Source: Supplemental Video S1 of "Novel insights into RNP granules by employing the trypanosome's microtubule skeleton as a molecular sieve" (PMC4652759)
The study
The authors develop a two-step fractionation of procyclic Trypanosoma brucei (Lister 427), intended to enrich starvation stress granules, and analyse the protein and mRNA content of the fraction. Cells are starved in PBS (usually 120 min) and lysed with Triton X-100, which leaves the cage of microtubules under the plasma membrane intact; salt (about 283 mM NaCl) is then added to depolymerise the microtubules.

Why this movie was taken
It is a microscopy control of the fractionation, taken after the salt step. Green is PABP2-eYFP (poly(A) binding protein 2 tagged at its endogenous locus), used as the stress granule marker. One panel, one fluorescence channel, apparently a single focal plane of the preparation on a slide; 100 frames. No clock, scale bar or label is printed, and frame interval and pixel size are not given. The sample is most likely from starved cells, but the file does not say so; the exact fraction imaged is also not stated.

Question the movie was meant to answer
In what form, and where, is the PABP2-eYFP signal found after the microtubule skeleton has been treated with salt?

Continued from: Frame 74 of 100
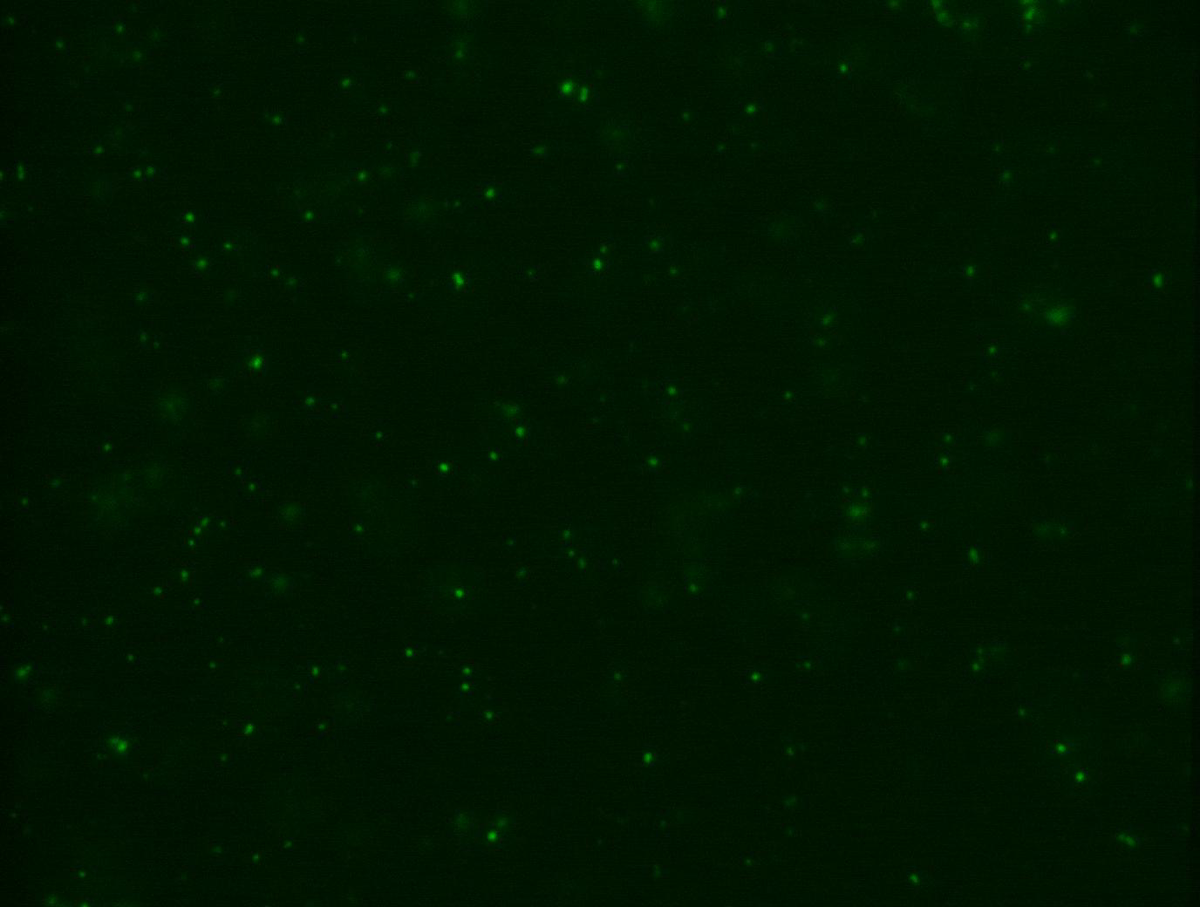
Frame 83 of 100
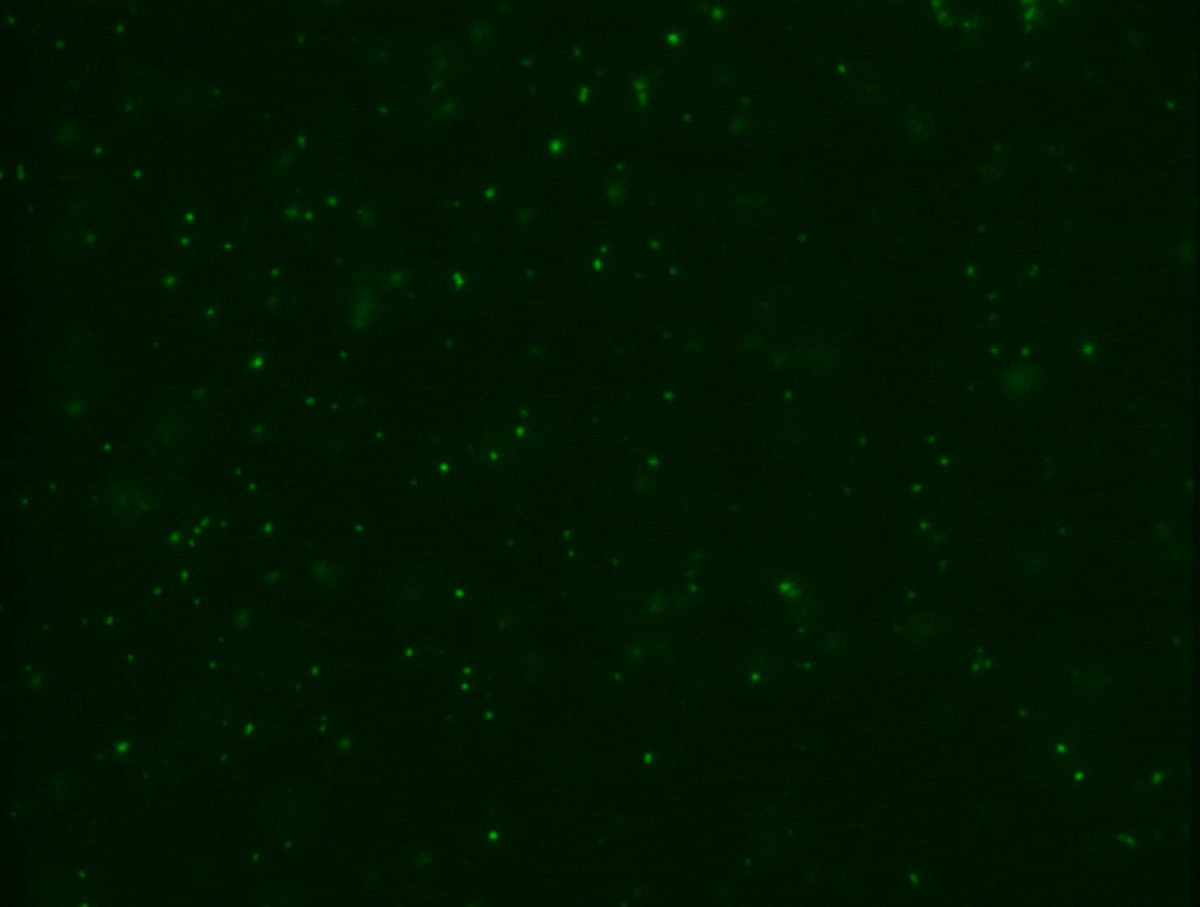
Flow still carries free PABP2 assemblies down and left, and it separates chance neighbours from ones that may be linked. Right of centre, the small granule that had caught up with the bright drifting one falls behind, so they were not bound. A different small granule then appears beside the bright one and travels with it to the end of the interval, shifting around it. That fits a loose link or a tumbling aggregate, though shared flow is still possible.

The upper-right body again keeps its satellite close while it drifts. Finally the main mass spreads into a disc as a small granule, probably that satellite, is sharp just above it. The two lie at different depths, which fits a tumbling linked body without proving it.

Anchoring takes more than one form. On the left, the elongated granule caught beside a dim fixed one stays there and only wobbles, so that capture holds. Just below it, a granule that has sat in one place as a blurred disc since the first frame becomes sharper without moving sideways; it has been held out of the focal plane, perhaps on a flexible remnant.

Elsewhere, near the top, the brighter member of a pair drifts off, blurs and returns sharp, while its partner stays fixed. The curved row and upper-edge clusters still resist the current.

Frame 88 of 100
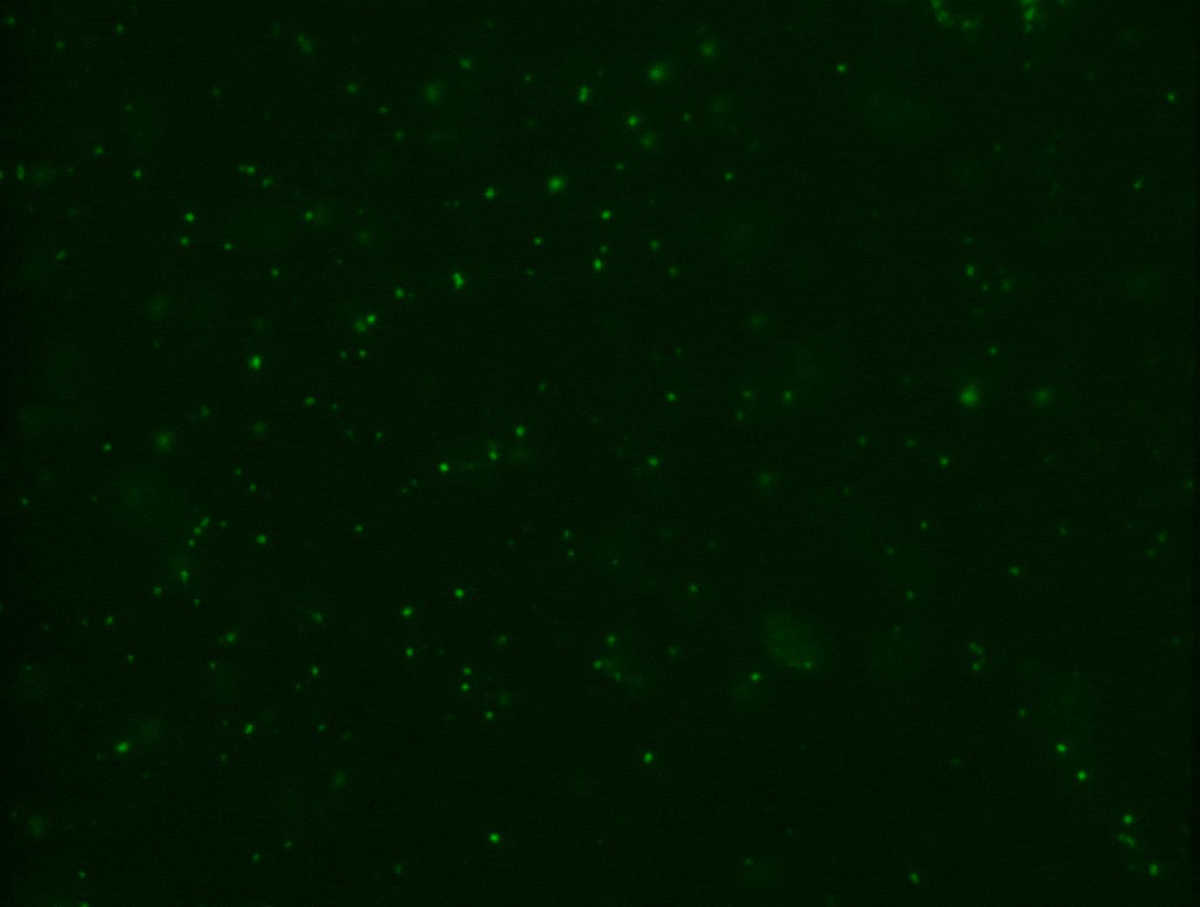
Flow keeps carrying the released PABP2 assemblies downward and leftward while diffusion scatters them in depth. Right of centre, the bright granule with a possible companion leaves the focal plane and spreads into a broad, mottled patch above a fixed granule. I can no longer follow the companion, so whether they were linked stays undecided. The upper-right body does the reverse: its disc moves left below a fixed granule without being held and condenses into a bright mass. Its satellite is no longer clearly separate, so it may have turned in line with the mass or drifted away.

On the left, a diffuse, elongated patch resolves into two neighbouring granules with little net drift; they may be loosely held or simply close together. At lower right, members of a small group rearrange but remain around the same spot against the current, which favours flexible tethering, perhaps to a cell remnant. The curved row and upper-edge clusters hold, and there is still no general dissolution.

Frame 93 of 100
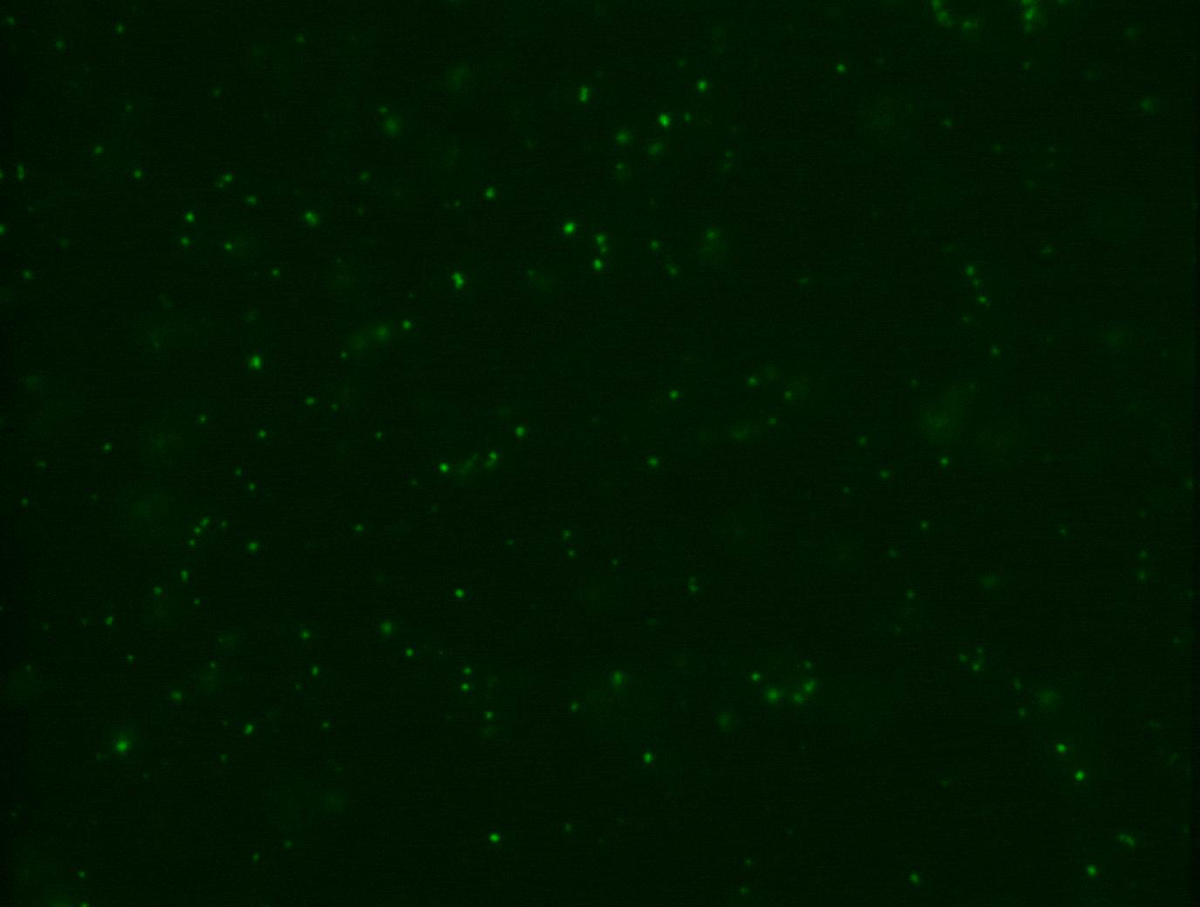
Some PABP2 granules may have been released not singly but in loose, multi-granule groups that travel with the flow. The broad, mottled patch right of centre sharpens from its lower edge upward into several distinct granules as it drifts down past a fixed one. I had followed it as one bright granule with a possible companion, and that was too simple: it could be a tumbling aggregate, a remnant holding several granules, or neighbours carried together. Its members rearrange as they come into focus, so any links are flexible.

The upper-right body's satellite reappears beside the mass before both blur into a faint, elongated patch. The satellite had therefore probably turned in line with the mass, which fits linkage, although a dim fixed granule at the patch's upper end adds to its apparent length.

Single granules remain free: near the lower-right corner, one passes over an elongated fixed particle and leaves it unchanged. On the left, the two neighbouring granules blur together again, still undecided. The curved row and upper-edge clusters stay anchored.

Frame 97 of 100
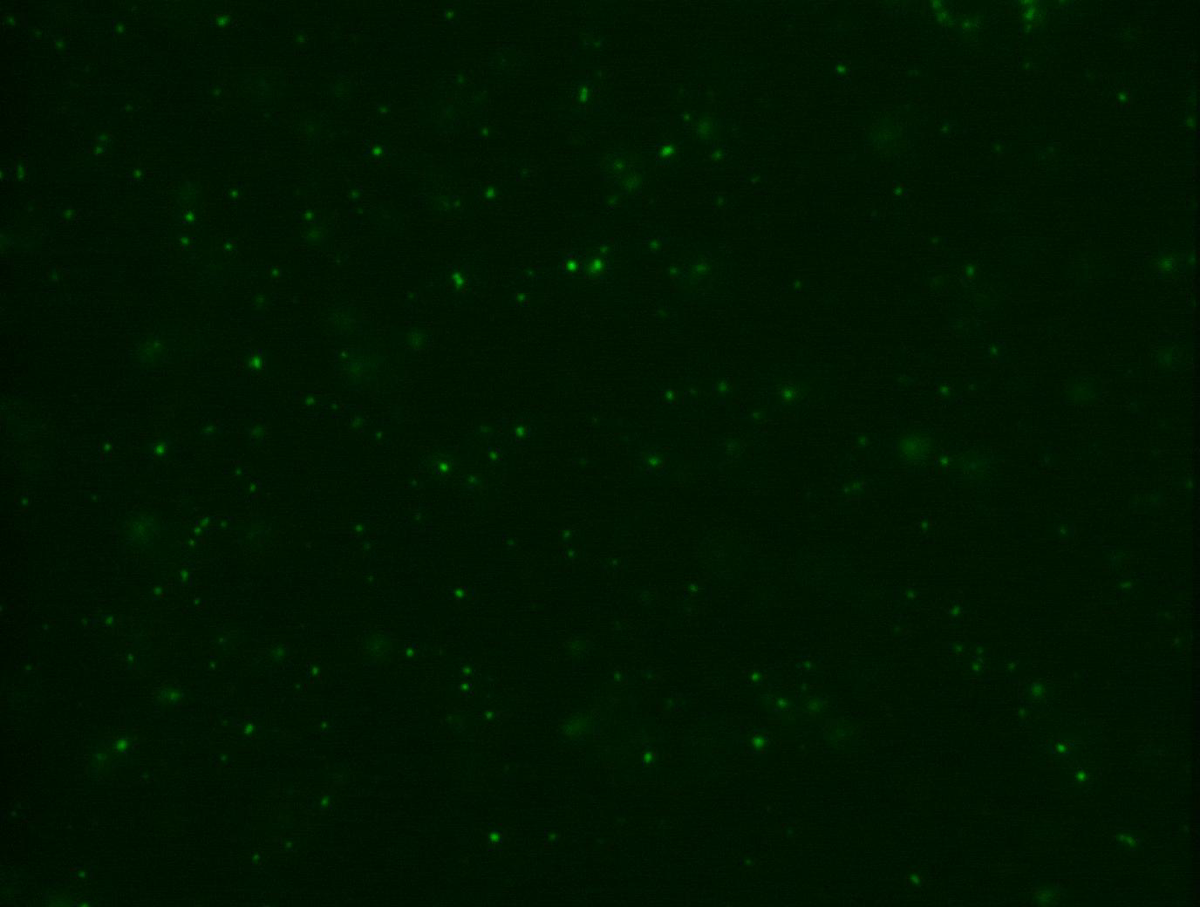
The flow keeps carrying free PABP2 assemblies, now more straight down than to the left, past granules that stay anchored. In the upper middle, one small granule slides past a tiny fixed neighbour and ends over the stationary granule below, so the two look like a single broad spot. This could be contact or overlap in projection; nothing yet shows binding. A bright granule just to the left descends alongside at a similar rate without touching, which again shows that shared travel alone is not proof of a link.

Right of centre, the granules that had sharpened together now spread out: one moves ahead and stays bright while others lag or blur, so any links must be loose or breaking, or the granules were merely neighbours. Nearby, the faint elongated patch resolves into a disc and a small granule, probably its satellite. The small one sharpens and stays almost in place while the disc moves on past a fixed granule without being caught, and the gap between them roughly doubles. If the two were linked, the link has parted.

A blurred granule toward the upper left sharpens again, while the curved row and upper-edge clusters hold, so released and retained granules still coexist.

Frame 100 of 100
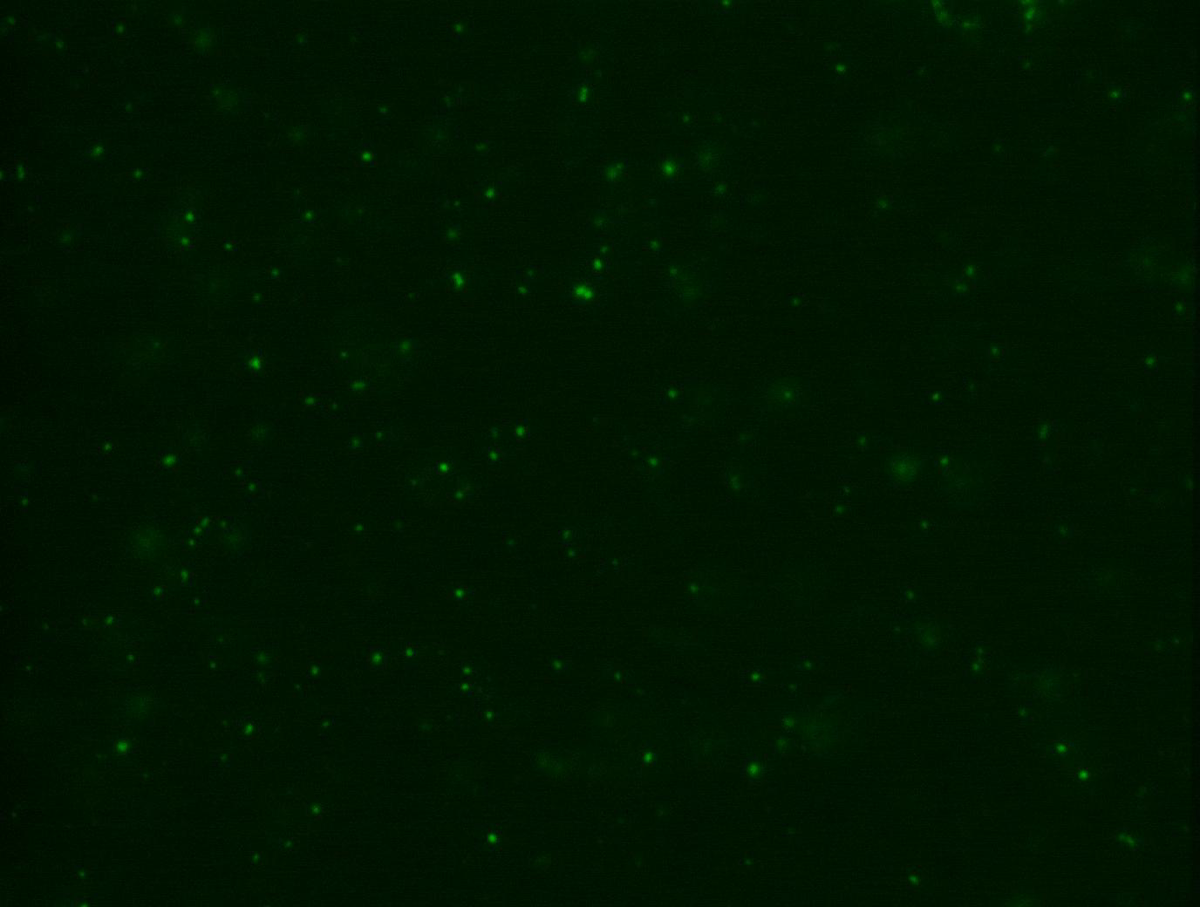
The PABP2 granules keep colliding and separating as flow carries the free ones mainly downward. In the upper middle, the small granule that lay over the stationary one slips out below it within one interval, so that contact was brief or only apparent. It then comes up against the bright descending granule, and the two end as one elongated spot; the movie stops before showing whether they stay together. Right of centre, a mobile granule blurs away from a dim fixed one it had been brightening, and another slides past a fixed partner. The curved row, the upper-edge clusters and the elongated granule caught on the left hold.

After salt, then, PABP2 remains in compact assemblies that show no general dissolution; fixed ones have dimmed evenly by nearly 30% since the first frame, probably by bleaching. Many granules are free in the fluid, others are anchored, a few change between the two, and some may travel as loose groups. This fits opening of the microtubule cage, but without a corset marker incomplete release and sticking to glass cannot be separated.

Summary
Starved trypanosomes gather most mRNA and proteins such as PABP2 into stress granules (PMC6075789). Triton opens the membranes, the microtubule corset should hold large granules back, and salt should dismantle it. The frame interval is unknown, so times are frame numbers.

At frame 1 PABP2-eYFP already sits in about 200 detectable particles over a low background, so its release precedes the movie. Roughly 110 positions stay occupied throughout. The other particles combine Brownian motion, in and out of focus, with a slow drift toward the lower left. This drift is present from frame 1 to 100, across the whole field, while fixed granules do not shift. Blurred granules drift about twice as fast as sharp ones, as expected if the focal plane lies near the glass, where flow is slowest. Most contacts separate again, but a few granules are held for a time or change state: one pauses right of centre (about frames 35–53), one stays beside a fixed partner (about 41–71), and one on the left is caught near frame 71 and stays to frame 100. Numbers fall only slightly. Fixed granules dim smoothly by about 28%, dim and bright ones alike, so bleaching is more likely than dissolution.

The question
The movie answers this partly. The form is clear: after salt, visible PABP2-eYFP is mainly in discrete, compact particles, at frames 1, 50 and 100. The place is less clear. Roughly half of the detectable particles move with the fluid past fixed ones, so they are outside intact cages. Others stay put, some in rows or clusters, and could be stuck to glass or held by remnants. No corset marker, unsalted control or unstarved control is shown, so the movie cannot show that salt caused the release, what fraction was released before imaging, or that every particle is a stress granule.

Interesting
1. Some granules are tethered rather than fixed or free. One near the centre jiggles by about its own width around one point for all 100 frames; another on the left sits out of focus in one place to about frame 73, then sharpens there. Flexible remnants could hold them. Confidence is high for confinement, low for what holds them. Test: image with tubulin and membrane labels, then under stronger flow.

2. Free granules meet others often but seldom stay, and none is clearly seen to fuse; the pauses and the capture on the left show that weak or occasional sticking does occur. Confidence is moderate for weak sticking, low for material state, since many contacts may be overlap in depth. Test: confocal tracking of two differently tagged granule populations, and FRAP.

3. Some granules travel as changing groups (upper middle, frames 44–56; upper right, frames 67–93). They could be loosely linked or floating remnants, but flow is present throughout and can mimic linkage, and both groups later scatter or lose members. Confidence is low. Test: track in 3D with tubulin and membrane labels, with and without RNase.

